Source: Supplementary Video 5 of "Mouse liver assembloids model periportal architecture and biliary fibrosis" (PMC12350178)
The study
The authors grow adult mouse hepatocytes as 3D organoids (HepOrgs) and combine them with bile duct cells (cholangiocytes) and portal mesenchymal cells to study the liver periportal region. Bile canaliculi are narrow channels between adjacent hepatocytes that carry bile.

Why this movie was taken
It belongs to tests of bile transporters in hepatocyte-only organoids. It shows a bubbly-shaped HepOrg at passage 2, in the medium called MM, given a fluorescent phosphatidylcholine (16:0-06:0 NBD PC, 4 µM), used to probe the phospholipid transporter MDR2. According to the methods, compounds were added one frame after imaging began. Live light-sheet imaging, maximum-intensity projection, single panel. Colour encodes NBD PC intensity (Royal look-up table; bar at top left, from blue for low through green, yellow and red to white for high). The printed clock runs from 0 to 735 min over 71 frames, about 10.5 min apart if evenly spaced. Scale bar 50 µm. In the last frame the clock and image are tinted red; the paper does not explain this.

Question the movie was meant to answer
Does the fluorescent lipid signal in the organoid change after addition, when, and where is it found?

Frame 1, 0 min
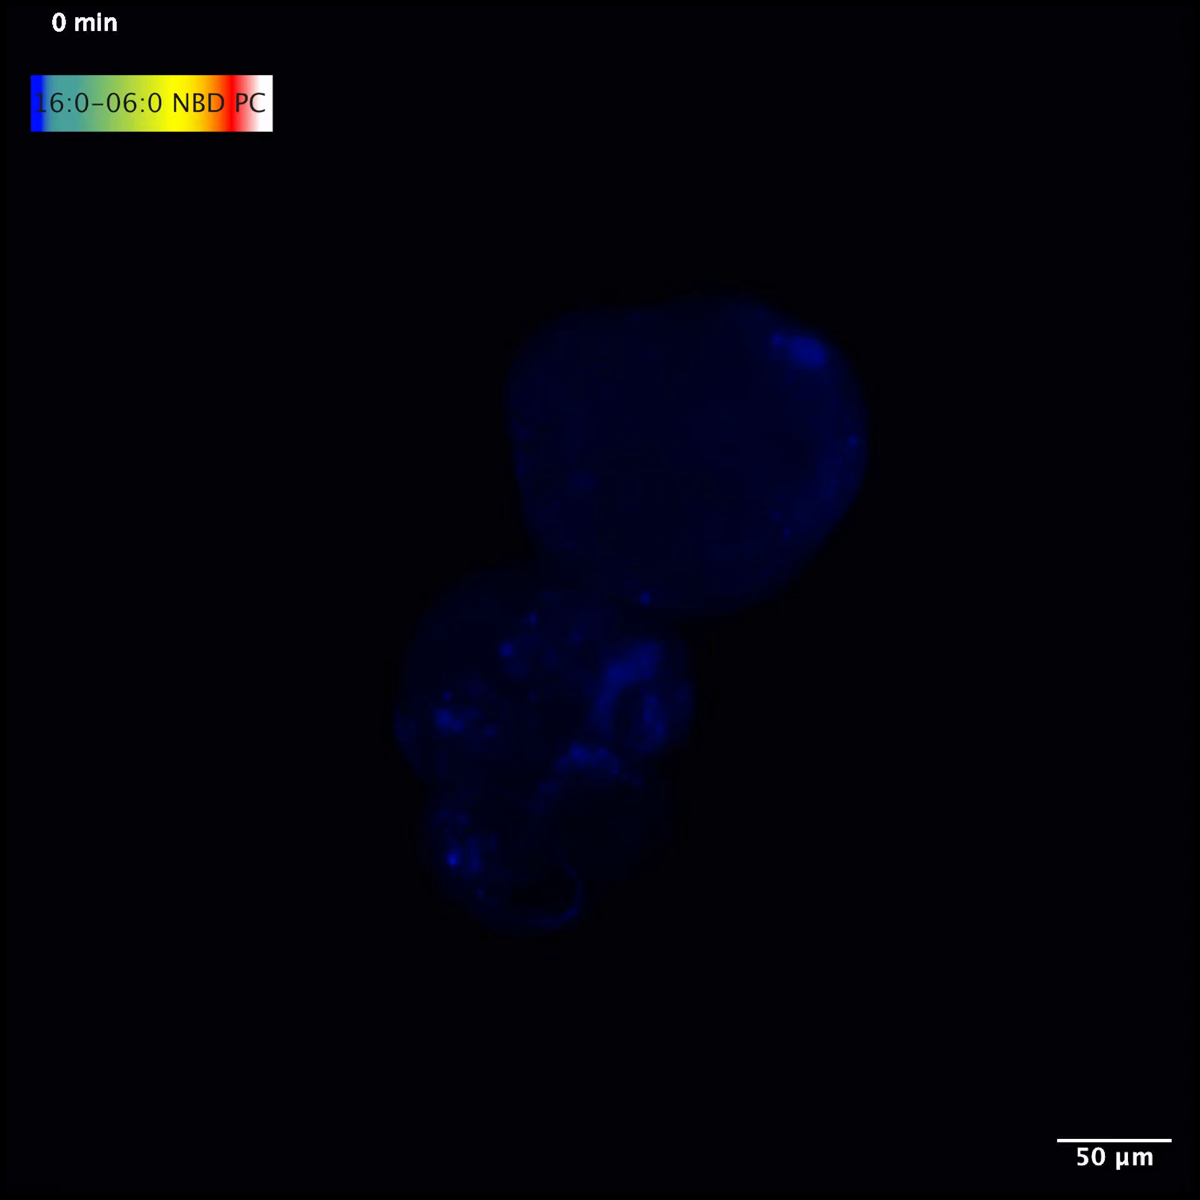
Adult mouse hepatocytes have built this organoid, with no bile duct or mesenchymal cells present. In liver, hepatocytes are polarised: they take up lipids across the basolateral membrane and seal narrow canaliculi between their apical faces. There, MDR2 (ABCB4) moves phosphatidylcholine to the outer leaflet of the canalicular membrane, where bile salts carry it into bile and the phospholipid softens their detergent action. The experiment offers the cells NBD PC, a phosphatidylcholine with a short fluorescent chain, and asks whether it enters and where it collects. Accumulation in a lumen would be consistent with MDR2 export, but signal alone could also reflect membrane insertion, endocytosis or metabolism of the probe.

The organoid is at baseline, since the methods place addition one frame after imaging began. The faint signal is therefore probably autofluorescence, from flavins throughout the cytoplasm and lipofuscin or lysosomes in the small puncta. The tissue forms a smooth, rounded lobe about 150 µm across, joined to a lumpier one where weak curved bands border dark, rounded spaces. Those spaces may be dilated lumens, fitting the "bubbly" shape, with the bands being the cells around them. The projection flattens depth, so neither can be confirmed here. No compartment yet holds strong signal.

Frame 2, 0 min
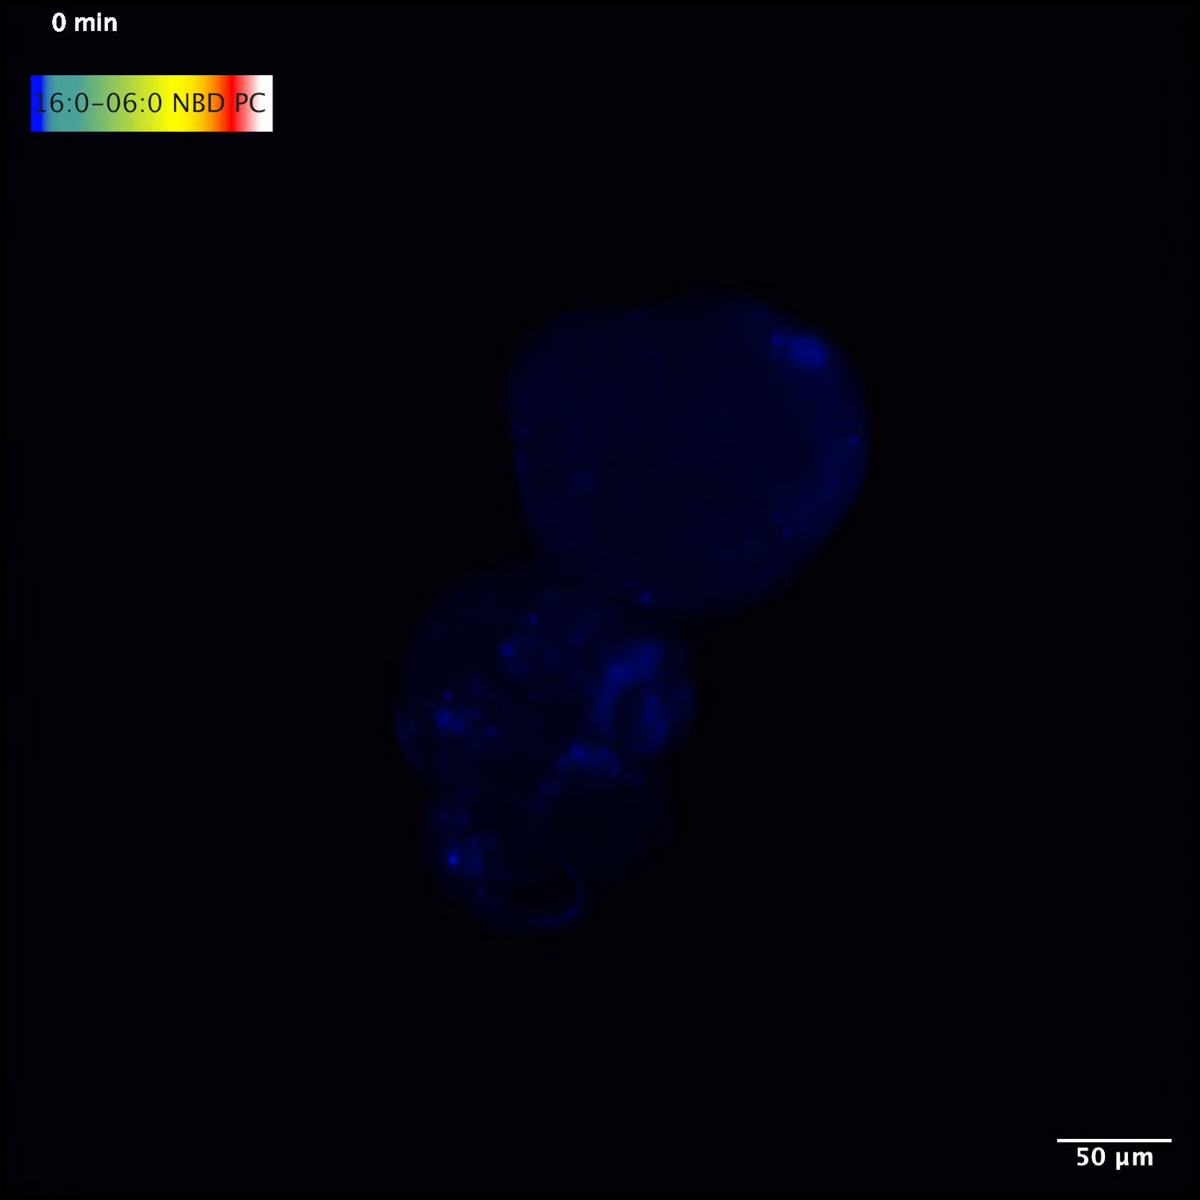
The organoid is still at baseline: its cells show no detectable gain of signal, and the clock still reads 0 min, so this is effectively the same moment. The puncta and curved bands in the lumpy lobe, and the small patch at the edge of the smooth lobe, keep their positions and brightness. This fits the earlier reading of the faint signal as probably autofluorescence, though two frames this close together cannot prove it.

The dark medium does not tell us whether the probe has arrived. NBD is known to fluoresce weakly in water and much more strongly in a lipid environment, so NBD PC at 4 µM could be nearly invisible until it partitions into cell membranes or collects with bile salts in mixed micelles. The first informative sign should therefore be brightening of the cells themselves, and nothing here yet bears on MDR2 activity.

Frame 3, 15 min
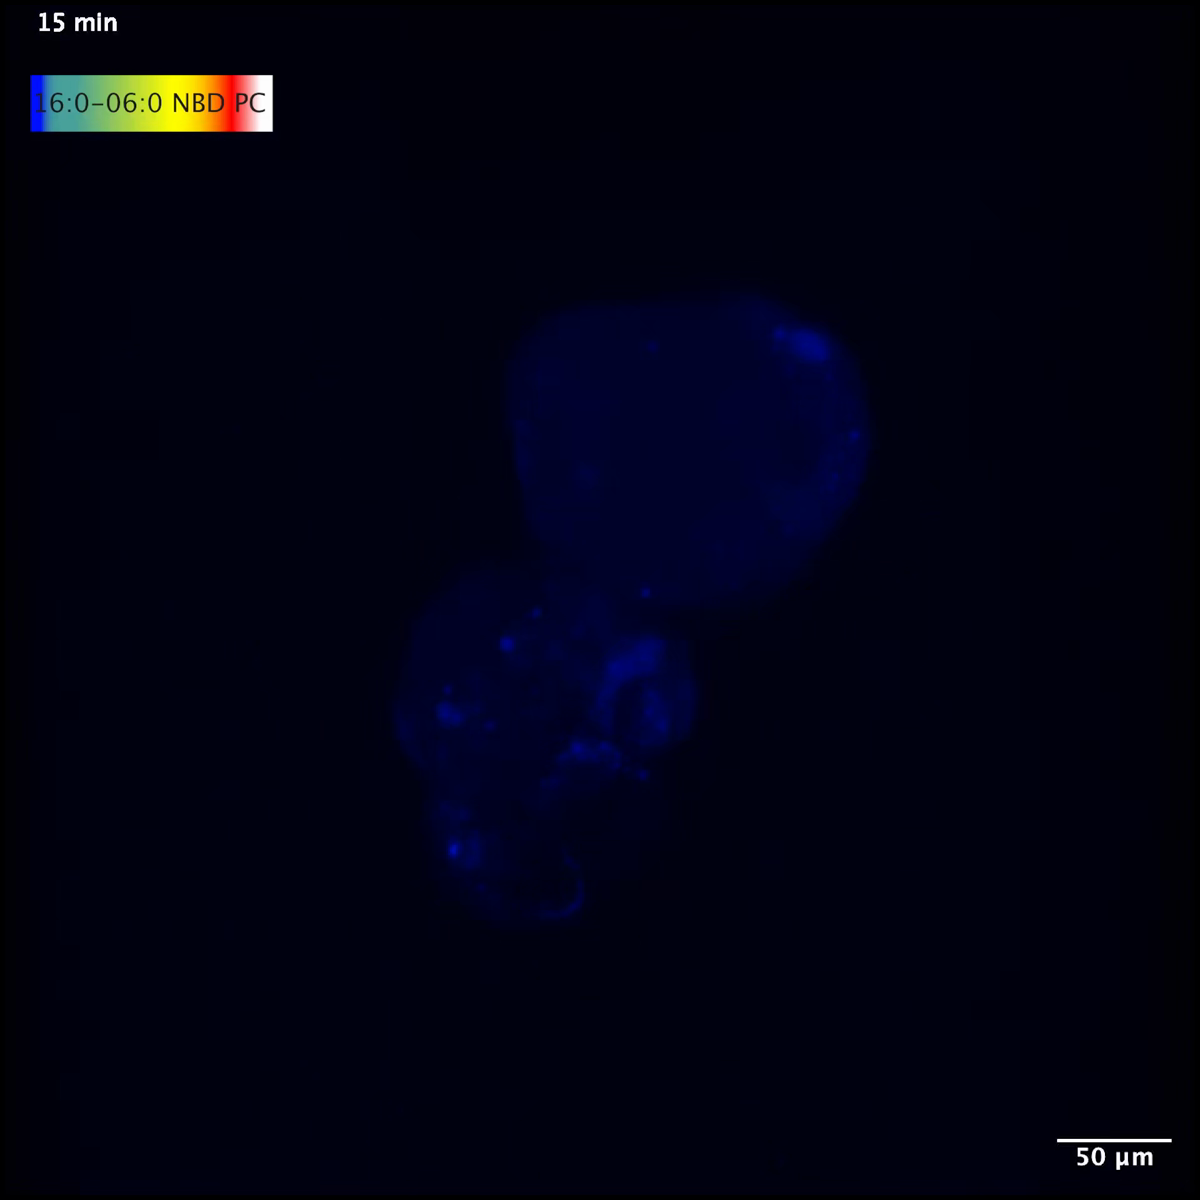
The organoid has not yet concentrated NBD PC to a level that stands out, but the probe may now have reached it. The surrounding medium, almost black before, carries a very faint, even haze, and the diffuse signal over the smooth lobe may be marginally higher. That would fit dissolved or loosely aggregated NBD PC around the cells, although a small background shift between exposures could look the same. If it is probe, my earlier expectation that the cells would brighten first was wrong.

Within the tissue, the curved bands, the edge patch and most larger puncta keep their places and intensity, as expected of the cells' own fluorescence. A few small puncta fade or appear, probably vesicles moving or small changes in what is captured, so they are not evidence of uptake. The dark rounded spaces remain dark, so these hepatocytes show no sign yet of delivering the lipid into a lumen.

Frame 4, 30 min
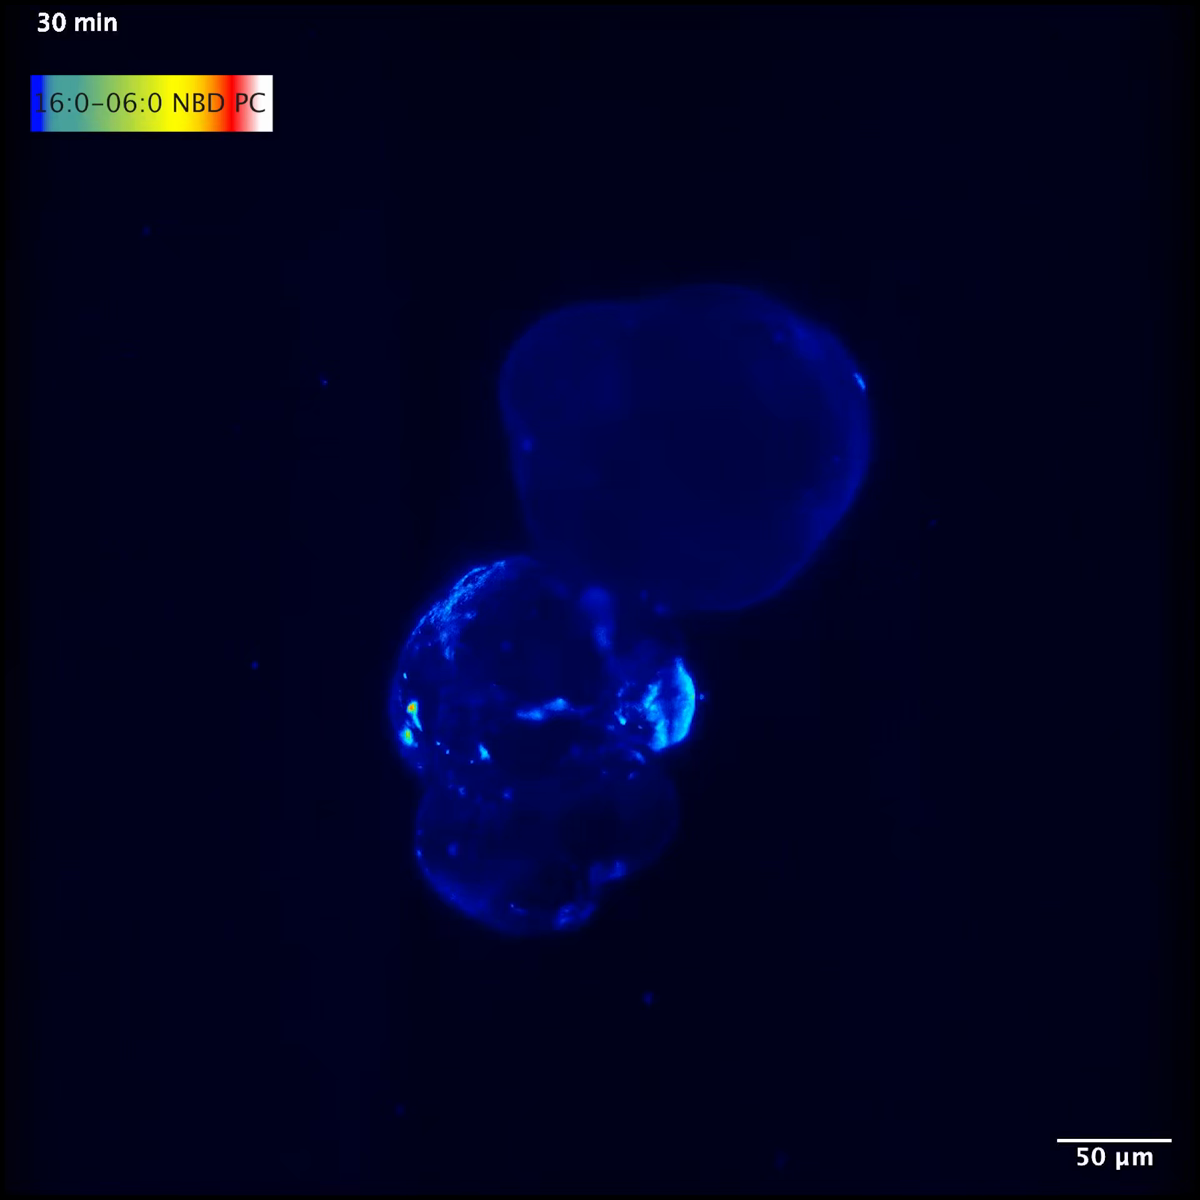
The organoid has begun to take up or bind NBD PC, very unevenly. The lumpy lobe gains strong signal in a speckled sheet along its outer surface, a broad patch in the bulge on the opposite side and two small, much brighter spots at its edge. The smooth lobe brightens less: its rim signal roughly doubles, and one small hot spot lights up on its outer edge. The medium has also brightened but stays far dimmer than the loaded sites, which supports probe arrival and fits NBD lighting up once it enters membranes.

The largely peripheral pattern suggests that exposed cells met the lipid first, inserting it into their plasma membranes and perhaps internalising some. The hottest spots could instead be adhering lipid aggregates or leaky, dying cells. A short streak lies over the lobe's middle, but projection cannot tell a canaliculus from surface signal. The large dark spaces have not filled, so MDR2 export is not shown. Some baseline landmarks, such as the smooth lobe's edge patch and a punctum in the lower part of the lumpy lobe, are still in place within a few micrometres. Most others are now hard to pick out, probably because brighter probe signal lies over them in the projection.

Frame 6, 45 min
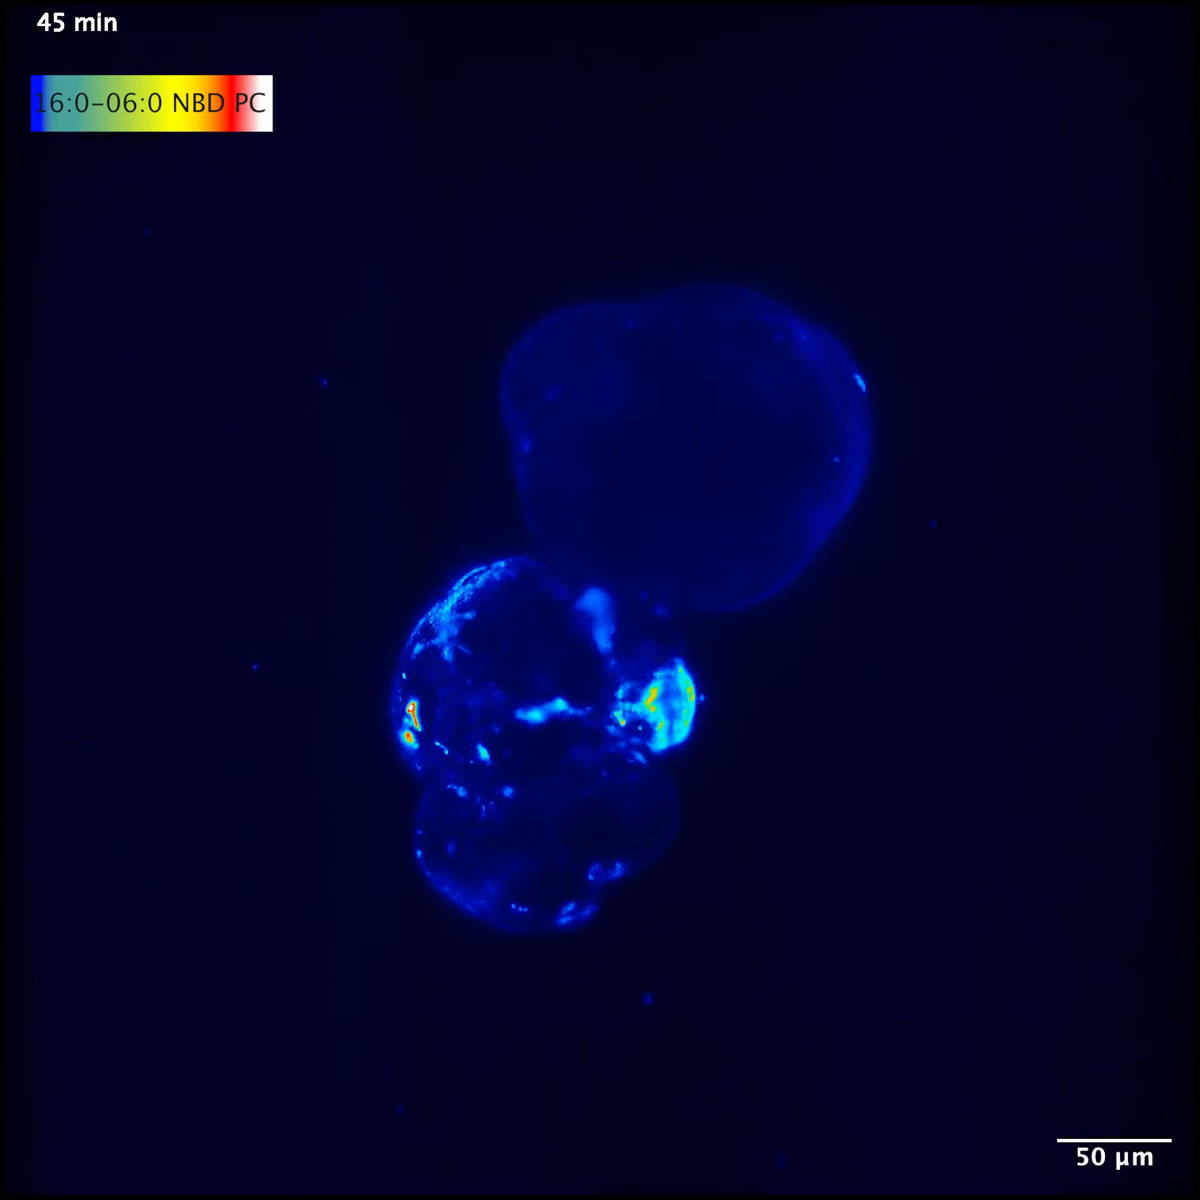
The lumpy lobe keeps accumulating NBD PC, mainly in the structures that had already begun to load. The patch in its bulge brightens strongly and develops hotter streaks, the two edge spots approach the top of the scale, and the central streak and a column beside the smooth lobe also gain signal. Because these sites hold their places, the cells are probably retaining lipid in fixed membranes, vesicles or narrow spaces. The faint haze in the medium is still strengthening too, so slow delivery of probe to the chamber probably sets part of the pace: C6-NBD PC is known to move between membranes within minutes once it reaches them (liposomes, PMC5460167).

The smooth lobe gains only slightly, again mostly along its rim, despite sharing the same medium, so its cells may bind or retain less lipid, though local access could differ. In the lumpy lobe, fine strands stand out below the speckled sheet, and short lines and a small ring-like outline sharpen lower down. These could be cell borders, canaliculi or vesicle clusters. The large dark spaces are still unfilled, so export by MDR2 remains unproven.

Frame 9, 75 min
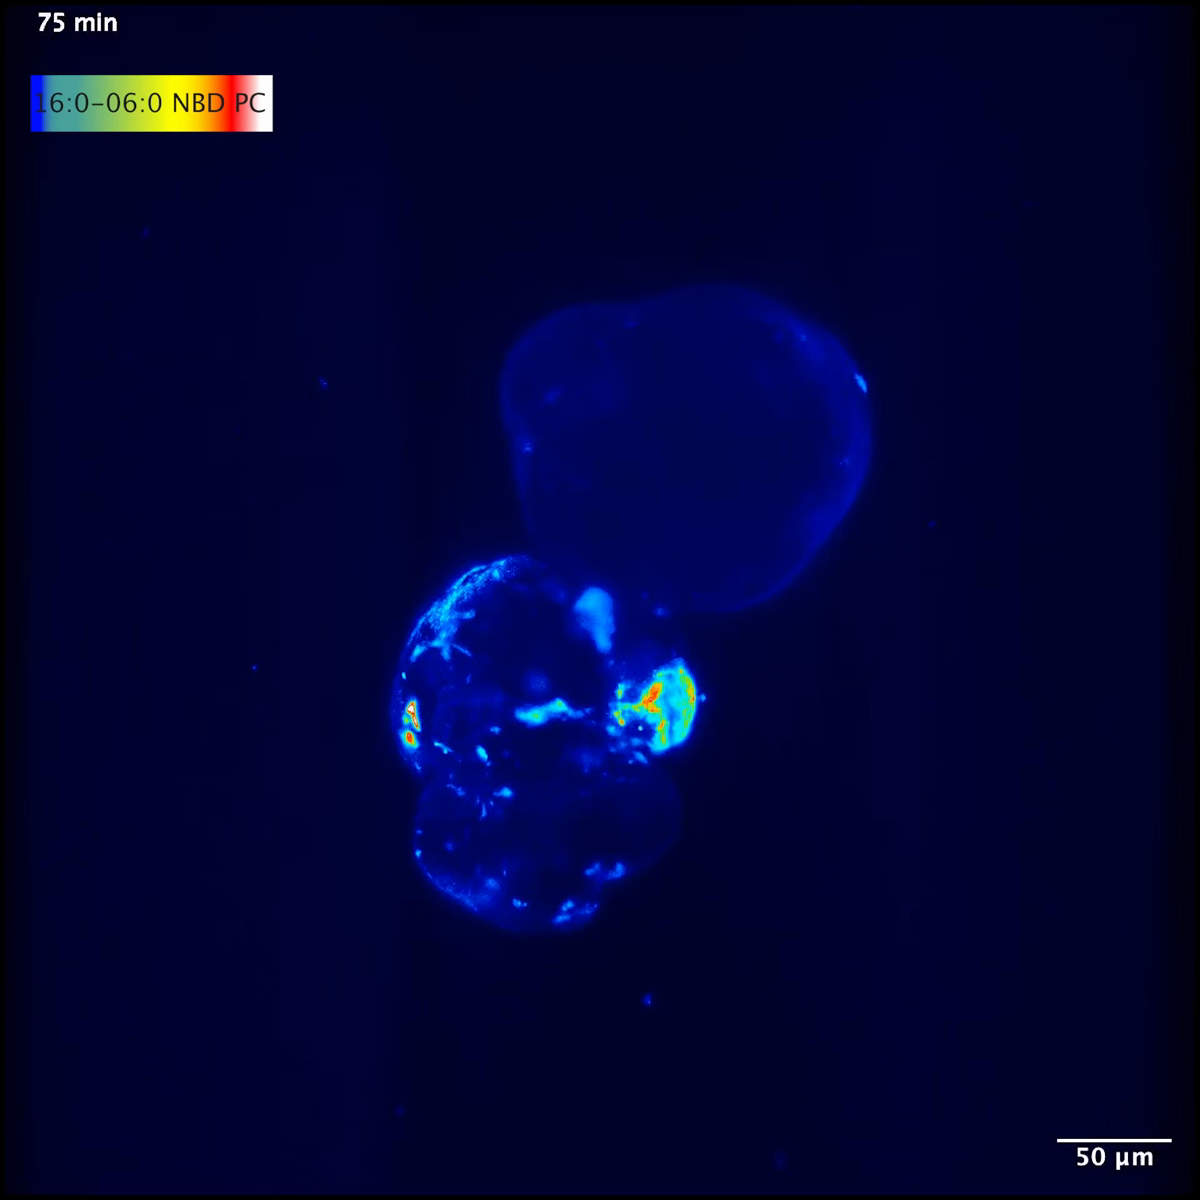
The lumpy lobe is still loading NBD PC, but the gain is now slower and mostly confined to its bulge. There, the streaks strengthen steadily into a hotter branching core and spread along the outer edge, while the column beside the smooth lobe broadens slightly. The speckled sheet, central streak and two edge spots change little, although the spots are already near the top of the scale and could hide a further rise.

The haze in the medium rises alongside and is itself levelling off. Because short-chain NBD PC exchanges readily between membranes through water, the steadier sites are probably tracking the probe around them and may be nearing balance with it. The bulge probably has more membrane to fill, internalises lipid or traps it in narrow spaces; damaged cells remain possible.

Lower down, the small ring-like outline has become separate patches, which suits shifting vesicles better than a fixed canaliculus. The smooth lobe's rim also brightens a little further, in step with the lumpy lobe but at a much lower level. The large dark spaces remain unfilled, so there is still no clear export into a lumen.

